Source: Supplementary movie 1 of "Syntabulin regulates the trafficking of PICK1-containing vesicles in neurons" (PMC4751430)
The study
The authors study PICK1, a peripheral membrane protein with a PDZ domain and a lipid-binding BAR domain, and syntabulin, a protein already known to bind the motor kinesin and to take part in cargo transport. They use cultured cell lines and rat hippocampal neurons to ask whether syntabulin has any part in the behaviour of PICK1.

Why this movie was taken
It is the basic two-colour live recording, with no drug added. COS7 cells were chosen because they are large and flat. They were transfected with RFP-PICK1 (red) and full-length GFP-syntabulin (green) and filmed one day later; overlap of the two appears yellow to orange. Microtubules, mitochondria and the nucleus carry no separate label. Single merged panel, widefield fluorescence, 60x objective, one image every 2 s for 2 min (61 frames). No clock or scale bar is visible in the frames.

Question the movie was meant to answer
Where are PICK1 and syntabulin relative to each other in a living cell, and how, if at all, does each change position over two minutes?

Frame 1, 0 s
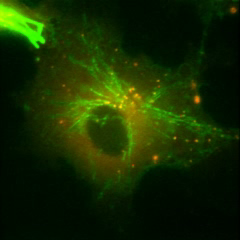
This COS7 cell makes two tagged proteins that could meet on the same membranes. PICK1 can coat curved vesicle membranes with its BAR domain and hold partner proteins with its PDZ domain. Syntabulin, known from other work, links cargo to kinesin, which mostly walks along microtubules toward the cell edge, while dynein usually carries cargo back toward the centrosome. The movie asks whether PICK1 structures carry syntabulin, and whether the two travel together.

At the start, PICK1 is split between a cytosolic haze, largely excluded from the nucleus, and discrete puncta, probably vesicles or small clusters of them. The puncta crowd beside the nucleus, with others scattered toward the periphery. Syntabulin mainly decorates long filaments that fan out from this same juxtanuclear region, which suggests microtubules radiating from a centrosome there, although elongated mitochondria could explain some segments. Many juxtanuclear puncta carry both signals and several lie along filaments, whereas other puncta are dominated by PICK1, so the overlap is partial. In a thick, widefield-imaged perinuclear region, some overlap could be simple stacking; shared movement would be stronger evidence. The neighbouring cell holds syntabulin in thick, rigid-looking bundles, probably because heavy overexpression bundles microtubules, a caution for reading the filaments here too.

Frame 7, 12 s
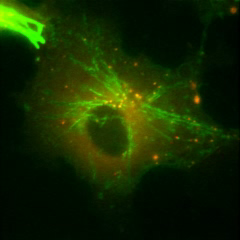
PICK1 and syntabulin are now behaving differently: the small PICK1 puncta relocate within seconds, while the syntabulin filaments largely hold their course, bending only slightly. This fits cargo moving over a persistent track network. The best candidate for directed transport is a punctum on the filament bundle beyond the juxtanuclear cluster. It steps steadily outward along the bundle, probably driven by kinesin on the microtubules, although nothing here identifies the motor. Another, on the other side of the cluster, shifts slightly inward, so not all movement is outward, and short shifts like this could also be diffusion.

Some peripheral puncta still carry both signals, and one in the wide side arm keeps them together as it shifts a short way, which favours a shared carrier over stacking. Its signals briefly separate, probably because it moves between sequential colour exposures. The juxtanuclear cluster loosens slightly, but most of its puncta stay, perhaps tethered. The large PICK1-rich bodies near the edge hardly move, so PICK1 alone does not guarantee mobility.

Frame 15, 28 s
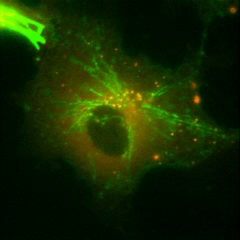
Some PICK1 carriers are alternating between runs and pauses, a pattern more like motor-driven transport than diffusion. On the filament bundle beyond the juxtanuclear cluster, the outward-moving punctum continues slowly, takes a faster run from about 18 to 22 s, then stalls and slips back slightly. In the side arm, a punctum carrying both proteins shifts toward the cell centre within about 2 s, then stays almost still. Its PICK1 and syntabulin signals, split during the shift, now coincide, which supports one shared carrier imaged in sequential exposures.

Traffic runs both ways at once. Along the filaments leading into the arm, a dual-labelled punctum moves steadily outward from 16 to 28 s, while a fainter one nearby slides past a parked neighbour by 22 s and then runs back inward. On the side of the nucleus away from the arm, a PICK1-rich punctum runs toward the cluster from 20 to 28 s, covering about a third of a nuclear length. So a carrier with syntabulin is not committed to moving outward. Dynein may share the load with kinesin, or the inward runs may follow microtubules of unknown polarity.

Most clustered puncta only jostle locally, the large peripheral bodies stay put, and the filaments keep their courses. Mobility therefore belongs to a minority of carriers at any moment.

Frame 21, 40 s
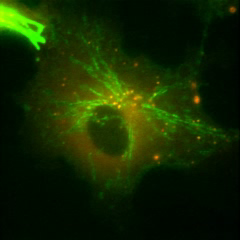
A carrier that had travelled out along the filament bundle now turns round and comes back along the same path, the clearest sign so far that one carrier can use both directions. The bundle punctum stays parked until 30 s, then runs inward from 32 to 40 s over almost half a nuclear length, ending close to where it began at 0 s. A handover from kinesin to dynein on one track would explain this, though neither motor is labelled.

In the side arm, the shared carrier that had been nearly still also resumes transport. It holds its place until 34 s, edges toward the cell centre, then makes a larger jump by 40 s. PICK1 now leads and syntabulin trails nearby, probably because sequential exposures catch a fast carrier at two places, although separation of the proteins cannot be excluded.

Above the short filaments beside the cluster, another small punctum shifts inward between 30 and 32 s and stops beside two stationary puncta, forming a row. They remain distinct, so this is not fusion. Another side-arm punctum drifts slightly outward.

Puncta within the juxtanuclear cluster rearrange over short distances, especially after 36 s. The syntabulin filaments keep their overall layout, apart from a short one beside the cluster that is lengthening outward.

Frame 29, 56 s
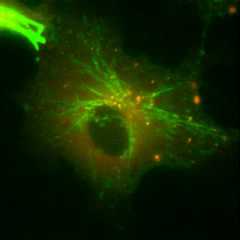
The side arm is now sending several carriers inward, and the one carrying PICK1 and syntabulin makes the clearest run. Its PICK1 and syntabulin signals, split at 40 s, come back together as it heads toward the cell centre. It covers most of the distance by 46 s, then creeps and nearly stops by 56 s, carrying both. This reunion argues that the proteins share a carrier and that the earlier split came from sequential exposures. A run that fades into a near-pause fits dynein-led transport, though the motor is unlabelled.

Two neighbouring puncta, farther out, also drift inward. A faint PICK1-rich punctum runs the other way, outward from 50 to 54 s, and draws up against one of them, so by 56 s the two look like one elongated body. On the bundle, the carrier that came back by 40 s stays parked.

The row above the short filaments breaks up as one punctum shifts sideways toward the cluster between 40 and 44 s and then parks, confirming the puncta were only neighbours. The syntabulin-labelled filament below reaches farther outward until about 52 s. It may be growing, sliding or gaining syntabulin, so the tracks are not entirely static. The large PICK1-rich bodies stay put.

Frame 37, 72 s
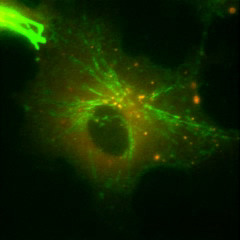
Carriers that had come in along the side arm are now moving in different directions, so reaching the cell centre does not commit them to joining the juxtanuclear cluster. The punctum beside the nucleus, the one that ran inward earlier, holds still until 62 s, shifts slightly, then moves between 66 and 70 s alongside the nucleus and away from the cluster. PICK1 pulls slightly ahead of syntabulin at 64 s and well ahead at 68 s, in mid-run; by 70 s the two coincide again, as on a shared carrier. Renewed movement after a pause suggests a motor re-engaging or a switch of track.

Farther out, the elongated body formed when two carriers drew together comes apart. Its brighter part moves inward from 64 s, with PICK1 again leading, and leaves the fainter one behind by 70 s. Because they arrived separately, this is more likely neighbours parting than membrane fission.

The pair beneath the short filaments tilts, then loses its paired form by 70 s, while another punctum appears between the cluster and the side arm. They may be linked, but its path is not resolved. The main filament tracks and large PICK1-rich bodies persist.

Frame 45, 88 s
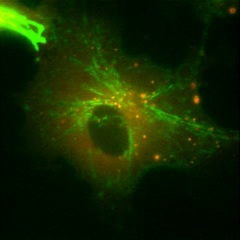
The filament network is again supporting outward as well as inward traffic. On the bundle beyond the juxtanuclear cluster, a punctum with both signals, probably the carrier that came back and parked there by 40 s, creeps outward until 82 s, moves faster by 86 s, then pauses. If so, one carrier has gone out, returned and set out again. Slow movement giving way to a run along a filament fits a kinesin-driven carrier escaping drag or a tether, though the motor remains unlabelled. In the side arm, a punctum carrying both proteins steps outward by 76 s, slips back slightly at 80 s, then creeps outward again to 88 s, so this arm is not a one-way inward route.

The carrier beside the nucleus creeps farther from the cluster until about 78 s and parks, keeping PICK1 and syntabulin together. Nearby, another punctum appears along the nucleus-flanking filaments by 78 s; two are visible by 88 s, through arrival, focus change or separation. Puncta at the base of the short filaments regroup more tightly, but their individual paths and any fusion are unresolved.

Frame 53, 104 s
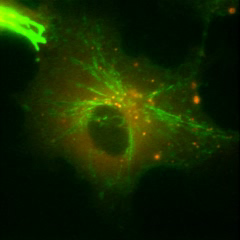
The carrier on the bundle extends its outward trip while another, long parked in the side arm, is hauled the other way. On the bundle beyond the cluster, the punctum that ran outward earlier pauses, jumps farther between 90 and 94 s and nearly stops beside a fainter spot. Near the arm's edge, a faint punctum that had barely moved leaves after 96 s and runs inward over about half a nuclear length by 104 s, PICK1 ahead of syntabulin for most of the run. A sudden, sustained run after so long a rest fits a motor engaging, perhaps dynein, and not diffusion.

Carriers at the base of the short filaments separate, so their regrouping was temporary. The brightest, rich in PICK1, stays put until 98 s, slides inward, and by 102 s gives way to a broader PICK1 patch at the cluster's edge. It was probably pulled in, although deformation or loss of focus could contribute and fusion is not shown. Its neighbour shifts slightly away from the cluster.

A dual-labelled side-arm punctum moves outward mainly after 96 s. The carrier beside the nucleus creeps slightly back, and its fainter neighbour disappears by 98 s. From about 94 s, a syntabulin filament between the bundle and the nucleus lengthens outward behind a brighter tip, perhaps growing or sliding. The large PICK1-rich bodies remain immobile.

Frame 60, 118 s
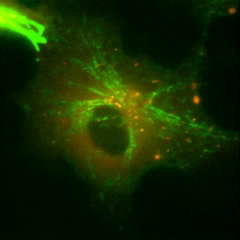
Carriers are now spreading back out into the inner side arm, while their neighbours move the other way. A punctum at the cluster's outer margin heads outward after 106 s and can be followed to 116 s, about a third of a nuclear length, perhaps drawn by kinesin. A second PICK1-rich punctum appears just beyond at 112 s, its origin unseen, and also moves outward, fastest by 118 s. The carrier that had come in from the arm's edge stops at 106 s, waits until 112 s, then slips back outward, another reversal after a pause. On these puncta syntabulin often trails slightly behind PICK1, as expected for moving carriers in sequential exposures.

Farther along the arm, a dual-labelled punctum steps inward. The carrier beside the nucleus creeps toward the cluster, mainly between 108 and 112 s, then parks with both proteins together. Above the short filaments, a nearly stationary punctum stretches by 118 s, with PICK1 and syntabulin offset, probably as it begins to move.

The syntabulin filament between the bundle and the nucleus keeps lengthening until about 116 s, and the nucleus-flanking filament bulges sideways from about 114 s, so the tracks themselves move. The large PICK1-rich bodies still do not move.

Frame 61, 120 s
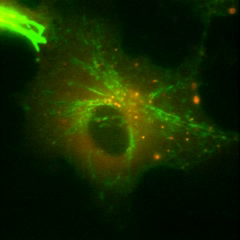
The parked carrier beside the nucleus now makes one of its clearer jumps, moving away from the cluster within a single 2 s interval with PICK1 and syntabulin still together. Such an abrupt restart after near-stillness, reversing its last creep toward the cluster, fits renewed motor pulling better than slow diffusion, though the motor is unlabelled.

In the side arm, two puncta whose signals were split at 118 s have barely moved and now show both proteins together, while a neighbour shifts outward with its signals still offset. Farther out, another edges inward.

The stretched punctum above the short filaments did not depart as I suggested. It slips back slightly and its PICK1–syntabulin offset flips sides, as expected if it wobbles between sequential exposures.

The filaments and large PICK1-rich bodies hold their places. Over two minutes, shared movement supports PICK1 and syntabulin riding common carriers in both directions, but does not show that syntabulin drives them.

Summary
PICK1 occupies a cytosolic pool and vesicle-like carriers. Syntabulin sits on some of these carriers and on long filaments, probably microtubules, that fan out from the juxtanuclear region. Carriers move over this more stable network in runs separated by pauses, as expected of motor-driven cargo. On the bundle beyond the cluster, one carrier goes out (0–22 s), waits, runs back along the same path at 32–40 s, parks, and probably the same carrier sets out again, with faster steps at 82–94 s. In the side arm, a dual-labelled carrier edges inward, jumps by 40 s, covers most of its path by 46 s and nearly stops by 56 s. Beside the nucleus, this same carrier restarts at 66–70 s, parks, creeps back at 108–112 s, then jumps away from the cluster at 118–120 s. A faint carrier that had stayed near the arm's edge runs inward at 96–106 s, roughly two-thirds of a nuclear length, then turns back outward after 112 s. Many clustered puncta only jostle, and the large peripheral PICK1-rich bodies scarcely move. Kinesin and dynein could explain the two directions, but neither is labelled.

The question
The movie answers it partly. PICK1 and syntabulin overlap on many juxtanuclear puncta and on several scattered ones, while some bodies are mainly PICK1 and the filaments mainly syntabulin. Individual carriers move both proteins together, inward (34–56 s) and away from the cluster (16–28, 66–70, 106–116 and 118–120 s). When a carrier moves fast, PICK1 usually appears ahead of syntabulin in whichever direction it has just travelled, and the two coincide once it stops. That is what one shared carrier gives if PICK1 is exposed just after syntabulin, and it argues against chance stacking. Crowding near the nucleus leaves overlap there uncertain. In the paper's companion recordings, long PICK1 steps almost vanish after nocodazole, in another cell that showed them before the drug, so they depend on microtubules; they are also rare in the one cell shown with the syntabulin fragment SBD. This movie alone does not show direct binding, identify the motor or prove that syntabulin causes PICK1 movement.

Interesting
Carriers reverse direction, at least some while still holding syntabulin. An outward-directed adaptor may therefore stay aboard while dynein or track choice sets direction. In vitro, vesicles carrying only dynein complexes and a kinesin-3 already show runs, pauses and reversals [PMC10662051], so no extra switch is required. I am confident of the reversals, less so of the mechanism. Simultaneous two-channel imaging with labelled microtubule plus ends, and acute kinesin or dynein inhibition, would test it.

The large PICK1-rich bodies stay put and carry comparatively little syntabulin. They could be anchored organelles, vesicle clusters or overexpression aggregates. Their immobility is clear, but their identity is unknown. Endosome and lysosome markers, photobleaching recovery and low-expression or endogenous tagging would separate these options.

Two syntabulin-labelled filaments lengthen outward at a steady and similar pace, one beside the cluster from about 20 to 52 s and one between the bundle and the nucleus from about 94 to 116 s; both stay extended afterwards. This could be microtubule growth, sliding, new syntabulin binding or an elongating mitochondrion. I am confident of both extensions, not of their cause. Labelled tubulin, a plus-end marker and a mitochondrial dye would distinguish these, with low syntabulin expression to check for bundling artefacts.

